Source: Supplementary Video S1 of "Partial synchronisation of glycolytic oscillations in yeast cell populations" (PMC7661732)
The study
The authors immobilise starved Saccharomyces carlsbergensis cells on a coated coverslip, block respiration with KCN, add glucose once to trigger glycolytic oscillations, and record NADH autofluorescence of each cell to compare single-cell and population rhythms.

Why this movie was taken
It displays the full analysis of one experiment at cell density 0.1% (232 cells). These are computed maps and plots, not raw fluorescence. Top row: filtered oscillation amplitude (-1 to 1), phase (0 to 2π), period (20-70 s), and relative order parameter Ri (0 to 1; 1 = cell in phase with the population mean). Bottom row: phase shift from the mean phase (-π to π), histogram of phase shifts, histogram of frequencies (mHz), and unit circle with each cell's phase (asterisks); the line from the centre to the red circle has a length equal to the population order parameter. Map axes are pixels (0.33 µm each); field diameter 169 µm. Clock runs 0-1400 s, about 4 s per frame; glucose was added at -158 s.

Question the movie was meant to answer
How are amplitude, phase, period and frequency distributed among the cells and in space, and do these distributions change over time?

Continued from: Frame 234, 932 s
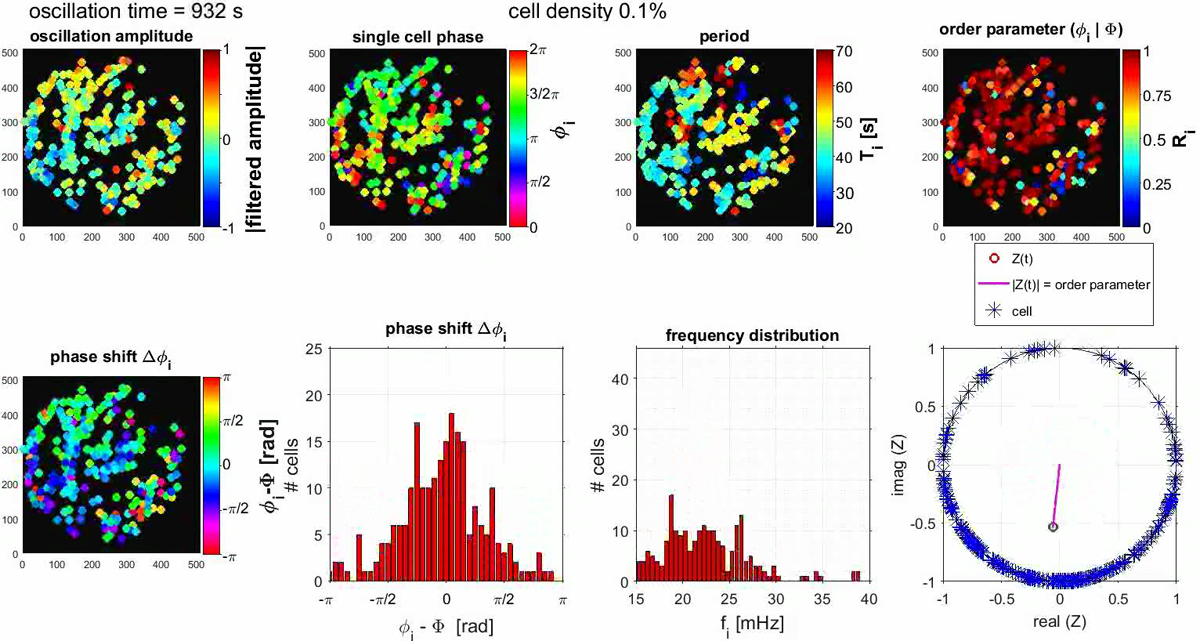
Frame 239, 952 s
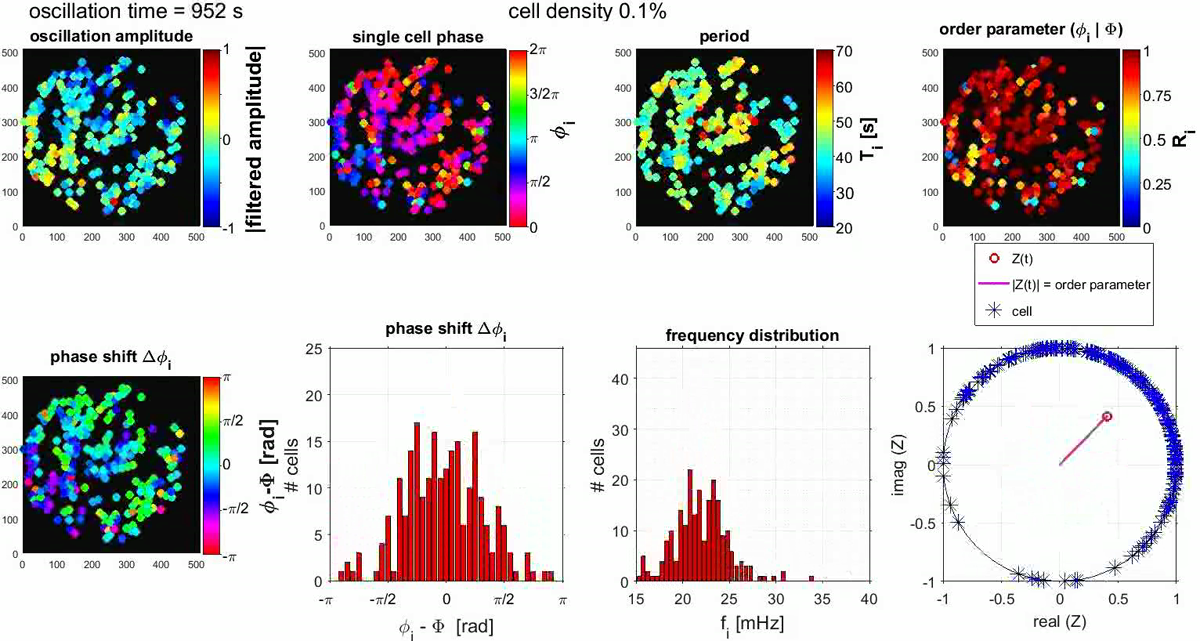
The cells are holding their partial synchrony while their pace becomes more uniform again. The order parameter edges up from about 0.53 to 0.57, and the mean phase advances about 0.4 of a cycle. Most frequencies gather near 19-26 mHz as the fast tail shrinks within a few seconds. So quick a recovery suggests that much of the earlier spread came from unreliable period estimates in weak rhythms.

The alignment has a spatial pattern. The side that aligned first now leads: its marginal cells run about 0.9 rad, or 7 s, ahead of the mean, and some reach a quarter-cycle. Their NADH is rising above baseline while the centre is low. Cells on the opposite side and along the upper margin trail the mean by about 0.5 rad, as they have since joining. The lead is recent, growing from near zero around 900 s as the leading side's cells ran near 42 s per cycle and central ones near 49 s.

Such an offset could arise from diffusing acetaldehyde coupling neighbours, or from these regional differences in pace. A uniform background fluctuation would not produce it, though an uneven one might. Half a cycle is too short to establish a travelling wave.

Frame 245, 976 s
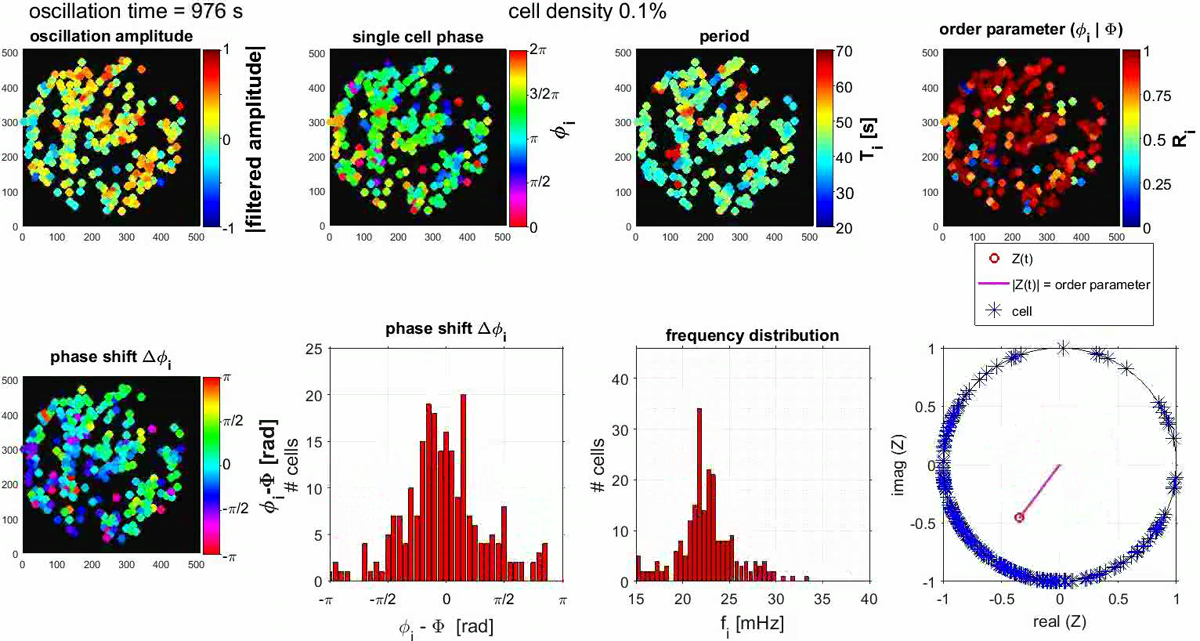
The cells are holding their partial synchrony as most complete another half-turn of glycolysis. The order parameter stays at 0.57-0.59 while the mean phase advances about half a cycle in 24 s, a 46 s rhythm matching the commonest frequency near 22 mHz. Filtered NADH moves from mostly below to mostly above baseline, as expected if GAPDH's production of NADH outpaces alcohol dehydrogenase's reoxidation across many cells.

The leading side keeps its head start. Its NADH rose before the centre's, and many of its cells are now back near or below baseline while the centre remains high. The phase-shift map gives them negative values, so I judge direction from the NADH sequence. This persistence makes a stable phase offset more likely, though not yet a travelling wave.

The frequency peak dips to about 18 cells, then reaches 34. Similar swings occurred before, so this is not evidence of locking. Acetaldehyde coupling probably maintains the alignment, but a minority near antiphase, mostly toward the margins, is not entrained.

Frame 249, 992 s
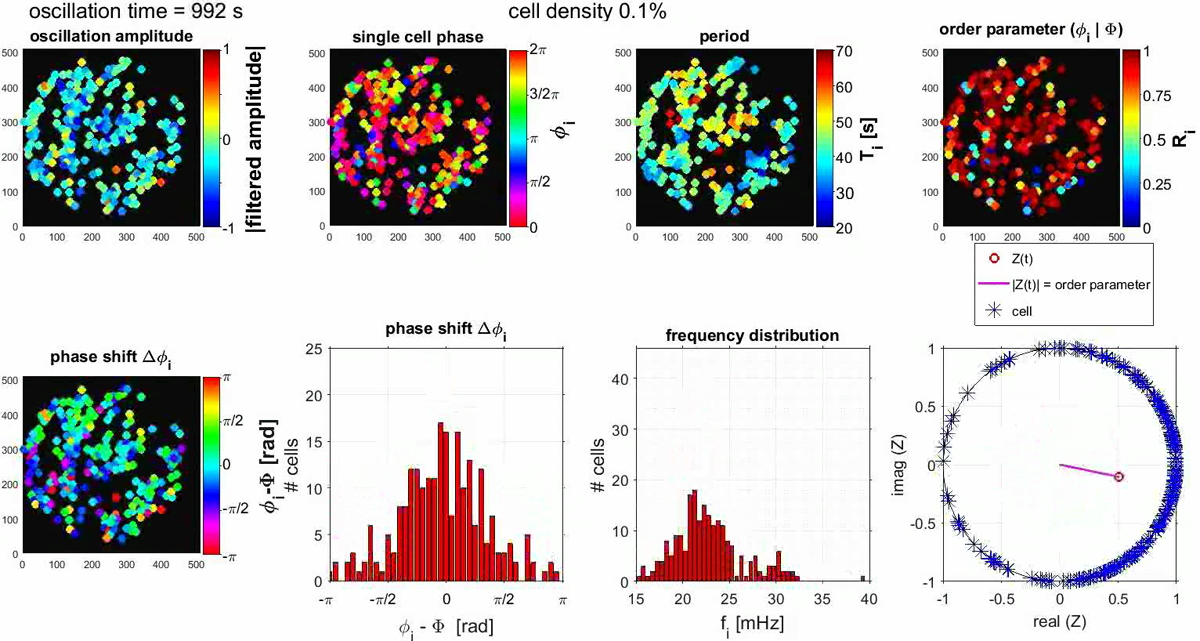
Most cells swing together from raised to lowered NADH, as expected when alcohol dehydrogenase reoxidises NADH faster than GAPDH makes it. The mean phase advances about a third of a cycle in 16 s, keeping a rhythm near 48 s.

Their alignment loosens slightly: the order parameter slips steadily from about 0.57 to 0.51 as phase shifts spread. This is little below earlier dips, so it is not yet a breakdown of synchrony. The leading side stays ahead, with many cells already starting a new phase cycle while those on the opposite lower side are still finishing theirs.

Pace disperses again. The frequency peak falls from 34 to about 18 cells, and a small fast group appears near 29-32 mHz. Many of these cells cluster on the lagging side, while central cells slow toward 50-55 s. The lagging cells may be speeding up to catch the group through acetaldehyde coupling, but weak rhythms could also give false short periods; seeing whether they close their phase gap would help separate these.

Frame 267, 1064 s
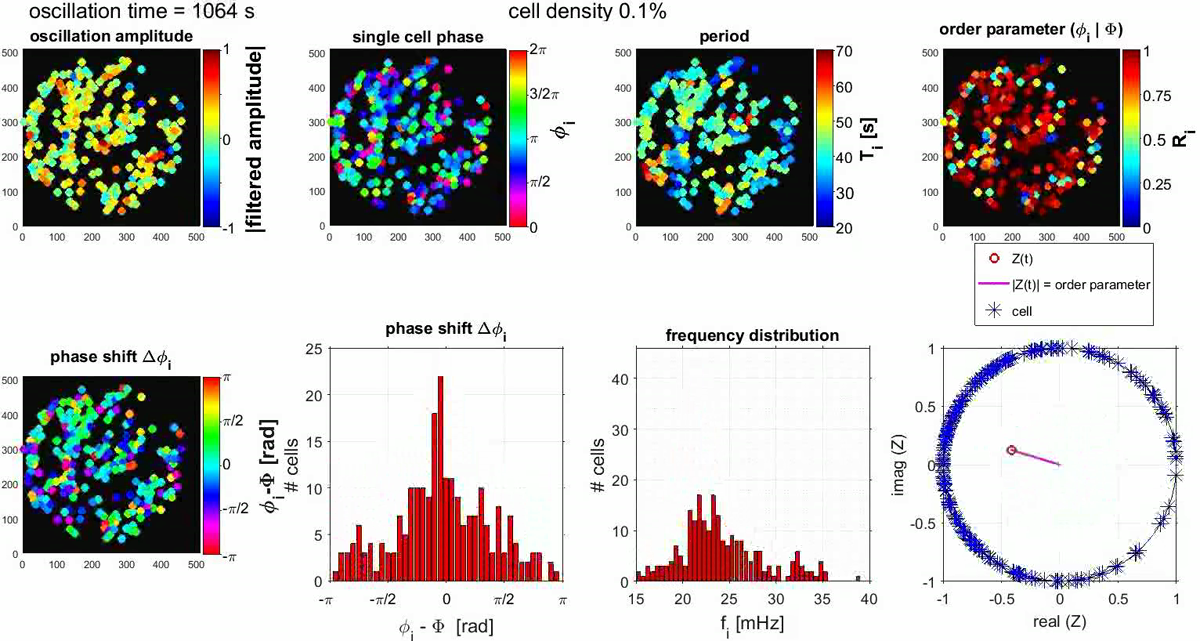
The cells regain and then begin to lose their partial synchrony. The order parameter recovers from about 0.52 to 0.58 by 1028 s, so the slip before 992 s was temporary. It then falls steadily to about 0.44 by 1064 s, below any dip since 840 s. The mean phase makes about 1.5 turns at a steady 48-49 s per cycle, and most cells still share the swing between lowered and raised NADH.

The loss is uneven: a core stays tightly in step, its phase-shift peak reaching 22 cells, while more cells move toward antiphase, many near the margins. The fast frequency tail shrinks around 1016 s, then returns and ends with a group near 31-35 mHz. Cells on the lagging side show fast and slow periods side by side but remain mixed in phase, so they did not clearly catch up, as I had suggested they might.

Coupling through acetaldehyde may be failing in weaker oscillators, perhaps as glucose runs down; noisier phase estimates could look similar.

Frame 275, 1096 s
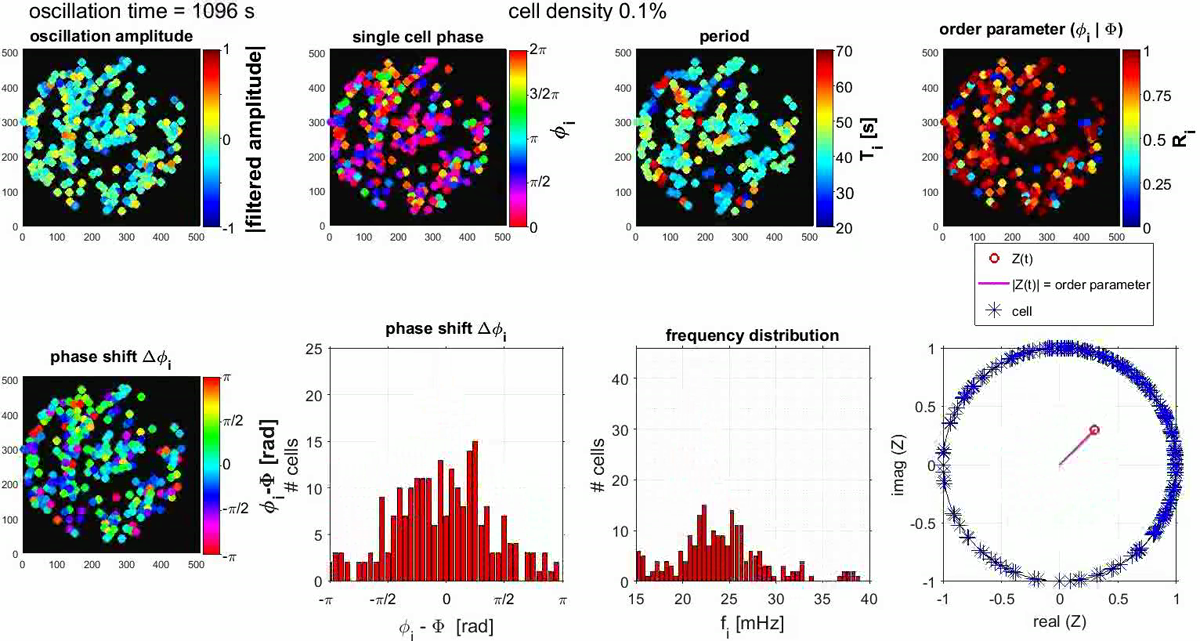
The cells have stopped losing synchrony overall, but their alignment has changed in kind. The order parameter stays near 0.42-0.49 while the mean phase advances about two-thirds of a cycle at 48 s per turn, so the steep fall before 1064 s did not continue.

The tightly aligned core I described has loosened. The phase-shift peak drops from 22 to 15 cells and becomes a broad plateau, with fewer cells reaching Ri near 1. Antiphase cells become slightly scarcer, which helps the average hold. The offset between sides has nearly closed: the formerly lagging side now moves level with the mean, and the leading side's head start has shrunk to about 0.2 rad. Part of the upper margin still trails.

Pace stays scattered, mostly 19-28 mHz. The group at 31-35 mHz largely disappears within about 15 s, while a few cells now read near 15 mHz, so these extremes are probably unstable estimates from weak rhythms.

The lagging cells had short periods before they drew level, so they probably caught up by running faster. Acetaldehyde coupling could have pulled them in, but a simple difference in pace would also carry them past, so the closing gap alone does not separate the two. A shared background signal remains possible.

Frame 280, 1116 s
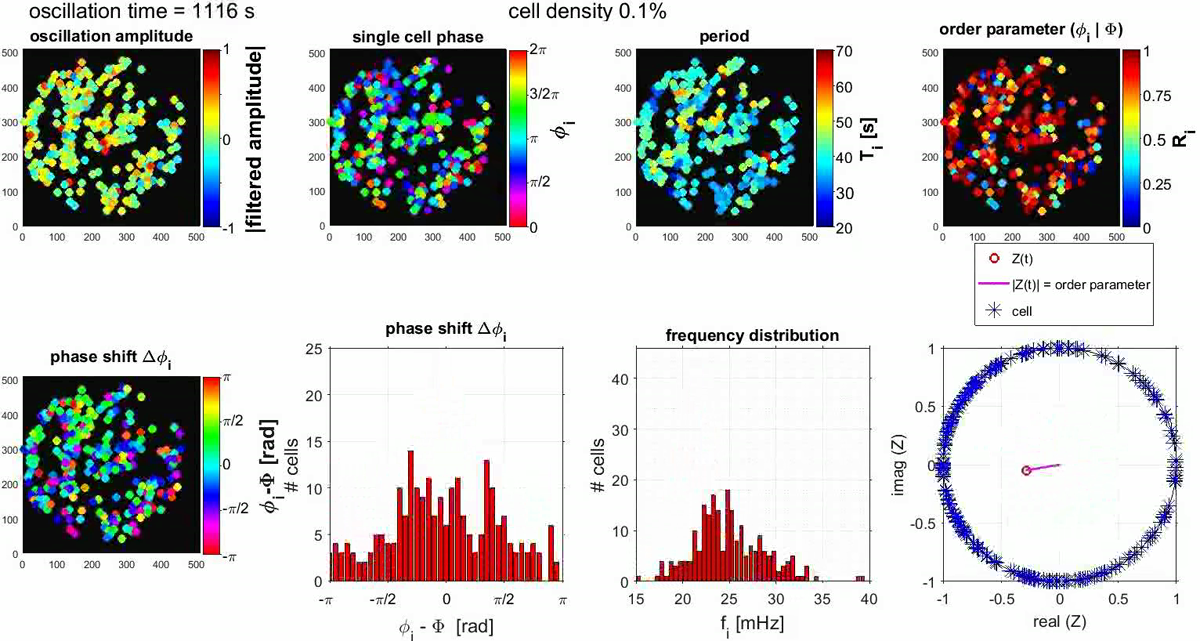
The cells are losing synchrony again: the order parameter falls from about 0.42 to 0.29, its level near 712 s during the build-up. My suggestion that alignment had stopped weakening was therefore premature. Most cells still pass from slightly lowered to slightly raised NADH, but the phase shifts have spread, with more cells near antiphase and uneven clusters about a radian either side of the mean.

Their pace is scattered and slightly faster, centred near 23-25 mHz, while the slowest readings near 15 mHz shrink. A group low in the field stays near 30-35 s throughout. The mean phase, however, turns once in about 48 s, slower than most single-cell estimates (median about 41 s). Faster cells pulling away from the shared rhythm could produce this, but so could unreliable periods in weak oscillations.

Acetaldehyde coupling is probably no longer strong enough to offset differences between cells, perhaps because declining glycolytic flux reduces its secretion. Noise in fading NADH rhythms could look similar.

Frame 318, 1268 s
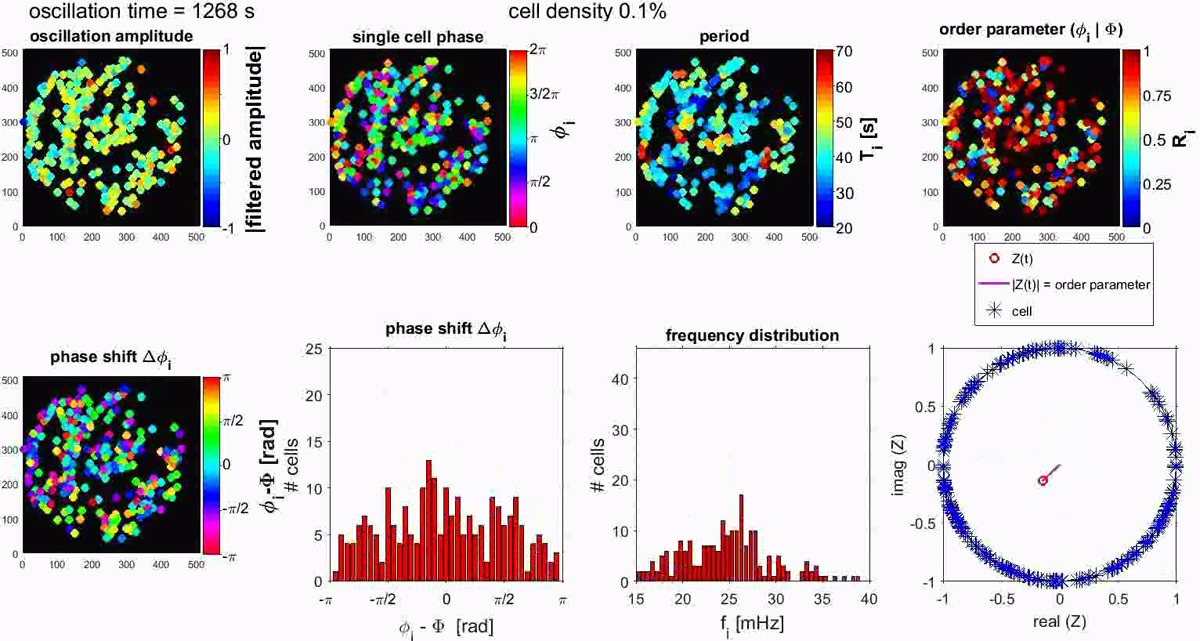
The cells' synchrony partly recovers and then fades again, so the decline I described at 1116 s was not a one-way loss. The order parameter falls to about 0.2 by 1168 s, rebounds to about 0.35-0.4 at 1192-1216 s as phase shifts regather around the mean, then drops to about 0.2. The final phase-shift histogram is broad, with many cells near antiphase, but the alignment still exceeds the chance level of about 0.07.

Single-cell clocks also disperse. The commonest frequency creeps to about 26 mHz, and by 1268 s frequencies span the whole 15-39 mHz range, with periods near 30 s beside others near 60 s. The mean phase, however, makes about three turns at 49 s each. A slower, loosely coupled subset probably still carries the shared rhythm while other cells wander.

Filtered NADH now stays close to baseline in most cells, suggesting that glycolytic oscillations are damping, perhaps as glucose falls. Weaker acetaldehyde pulses would couple cells poorly, but noise in such small signals would also scatter phase and period estimates.

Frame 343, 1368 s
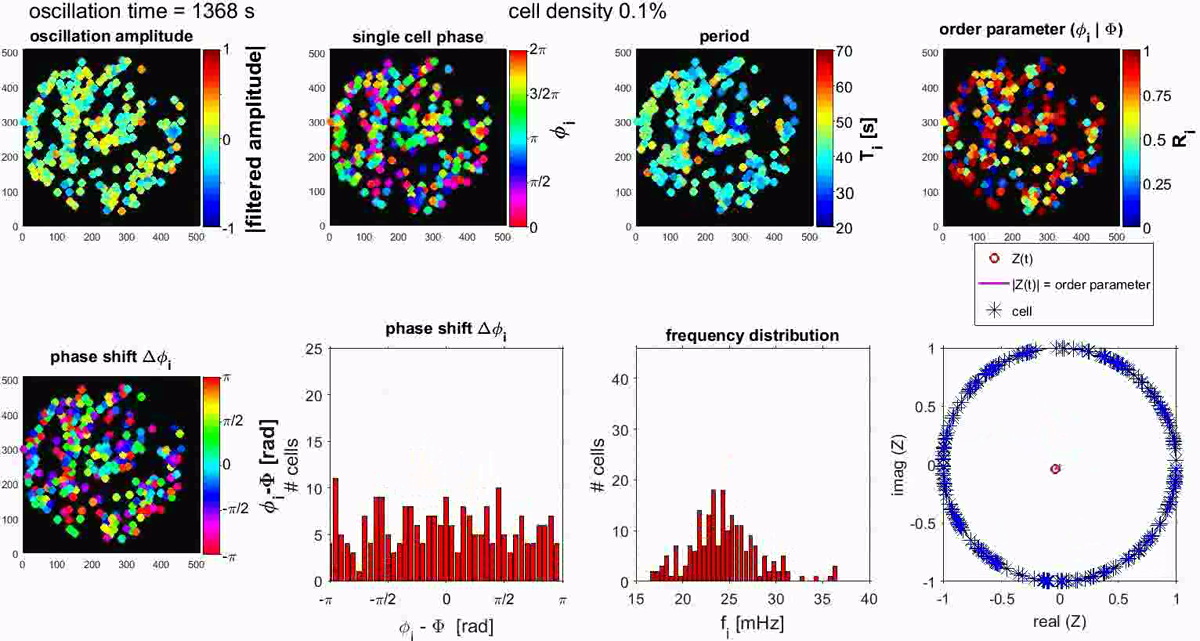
The cells have lost the last of their shared timing and again behave as separate glycolytic clocks. The order parameter eases from about 0.2 to 0.15 by 1300-1320 s, holds there through 1352 s, then drops to about 0.04, within the range expected by chance. Phase shifts now fill the circle almost evenly. The mean phase still completed two turns at about 50 s each, so the weak, slower shared rhythm lasted almost to the end.

Their pace became more alike meanwhile: the commonest frequency returns from 26 to about 24 mHz, and most periods settle near 40-45 s. The extreme dispersion I described at 1268 s was therefore temporary, and similar pace again fails to produce common timing.

Filtered NADH remains near baseline in most cells. Acetaldehyde pulses from such weakened oscillations are probably too small to entrain neighbours at this density. However, noise-dominated signals could also yield random phases, and filtering near the record's end makes the last drop less certain.

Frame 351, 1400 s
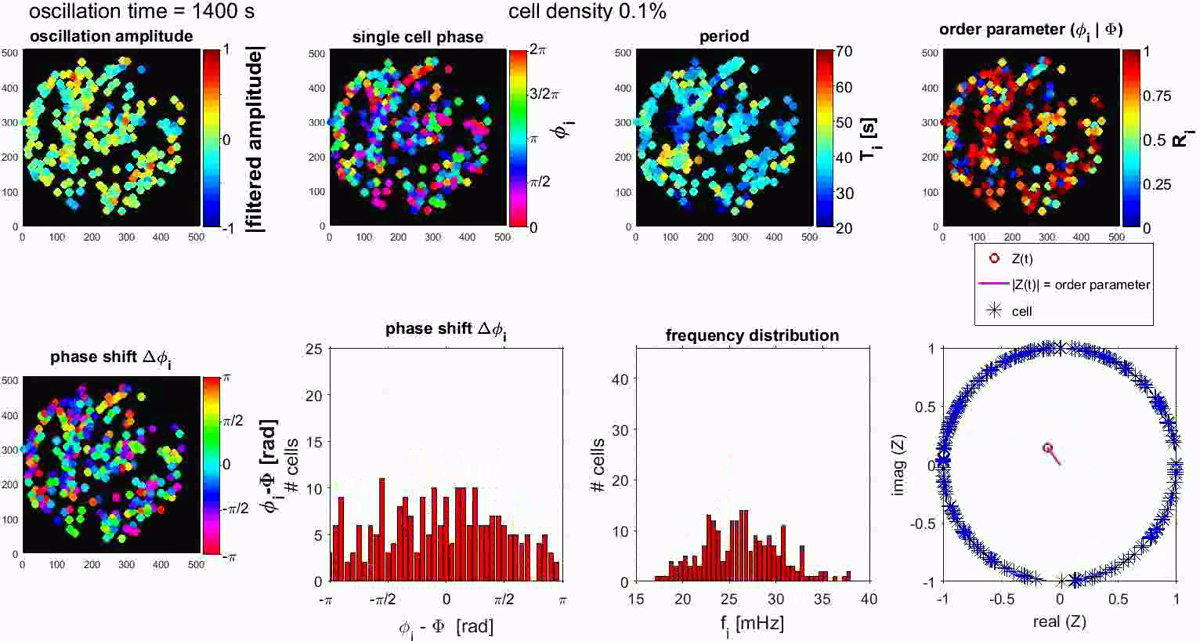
The cells end the record loosely aligned rather than fully independent. The order parameter stays near 0.04 until about 1384 s, then climbs at each step to about 0.18, and phase shifts form a low, broad hump around the mean, though cells still occupy every phase. That exceeds the chance level of about 0.07, so my statement that the last shared timing was lost was premature.

Their pace disperses and quickens: the frequency peak falls from 18 to about 14 cells and the bulk shifts toward 26 mHz. Many cells now read 35-40 s, while a small group near one margin stays near 50 s.

Filtered NADH remains close to baseline, so these weak oscillations probably exchange little acetaldehyde. The rise lasts less than half a cycle, and filtering at the record's end can distort phase and period together, so it is not good evidence of renewed coupling. The sustained partial synchrony at about 840-1050 s remains the stronger case for coupling at this density.

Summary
Each starved, cyanide-blocked yeast cell is a glycolytic oscillator. Feedback on phosphofructokinase is known to make flux pulse, and NADH follows as GAPDH makes it and alcohol dehydrogenase reoxidises it. Secreted acetaldehyde is the presumed coupling signal.

At 0 s phases filled the circle (order parameter about 0.07) and most cells ran at 20-25 mHz. By 60-244 s NADH swings grew and frequencies narrowed, then slowed to about 20 mHz by 596 s. The population stayed near chance, but from about 320 s cells along one side were loosely aligned with each other (about 0.33). From about 640 s, as swings weakened, alignment spread through the centre and, after 800 s, to the opposite side: 0.3 at 712 s, 0.48 at 840 s, and 0.5-0.6 through most of 872-1050 s. It then fell unevenly, to about 0.2 at 1168 s and, after a partial rebound, 0.04 at 1368 s; the late rise to 0.16-0.18 is unreliable. Frequencies scattered and quickened to about 26 mHz. Weak acetaldehyde coupling probably produced the transient synchrony, but the movie does not measure it.

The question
Partly answered. The distributions clearly change. Phase goes from nearly uniform (0, 596 s) to one broad peak around the mean (932 s), loosens (1096 s) and is almost flat by 1400 s. Frequency is narrowest near 244-420 s at about 21 mHz, and mostly broad after 800 s. Filtered NADH swings are largest in the first 400 s, then fade steadily to about half that size by 1100 s.

In space, fast and slow cells mostly intermingle and regional period differences are brief. Phase is mixed at first, then locally aligned along one side. Around 950-1000 s that side leads by about 0.5-0.7 rad and the opposite side lags by about 0.2-0.5; the lagging side draws level by about 1070 s, without a demonstrated wave. The cause of synchrony, and late periods from weak signals, remain uncertain.

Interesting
1. The population aligned only as its NADH swings weakened, not when its frequencies were most alike. Weak oscillators may be easier to entrain, or acetaldehyde may need time to accumulate. In the companion 0.3% recording the order parameter reached about 0.8, again without frequencies narrowing, which fits a coupling that strengthens with density. The timing is clear, the cause uncertain. Washing acetaldehyde away by perfusion, or pulsing it at early and late times, would test this; analysing cell-free regions the same way would expose a shared background signal.

2. The side that aligned first later led the partly synchronised population. This could reflect diffusive coupling or uneven local conditions. I am fairly sure of the offset, but not of its cause. Repeats with a rotated chamber, controlled flow and mapped local density would separate them.

3. After about 1100 s the mean rhythm kept a 48-50 s cycle while most single-cell estimates were shorter. A slower, coupled subset may carry the rhythm, or noise may shorten estimates. Confidence is low. Tracking unfiltered NADH in individual cells and simulating noisy, decaying oscillations through the same analysis would distinguish these.

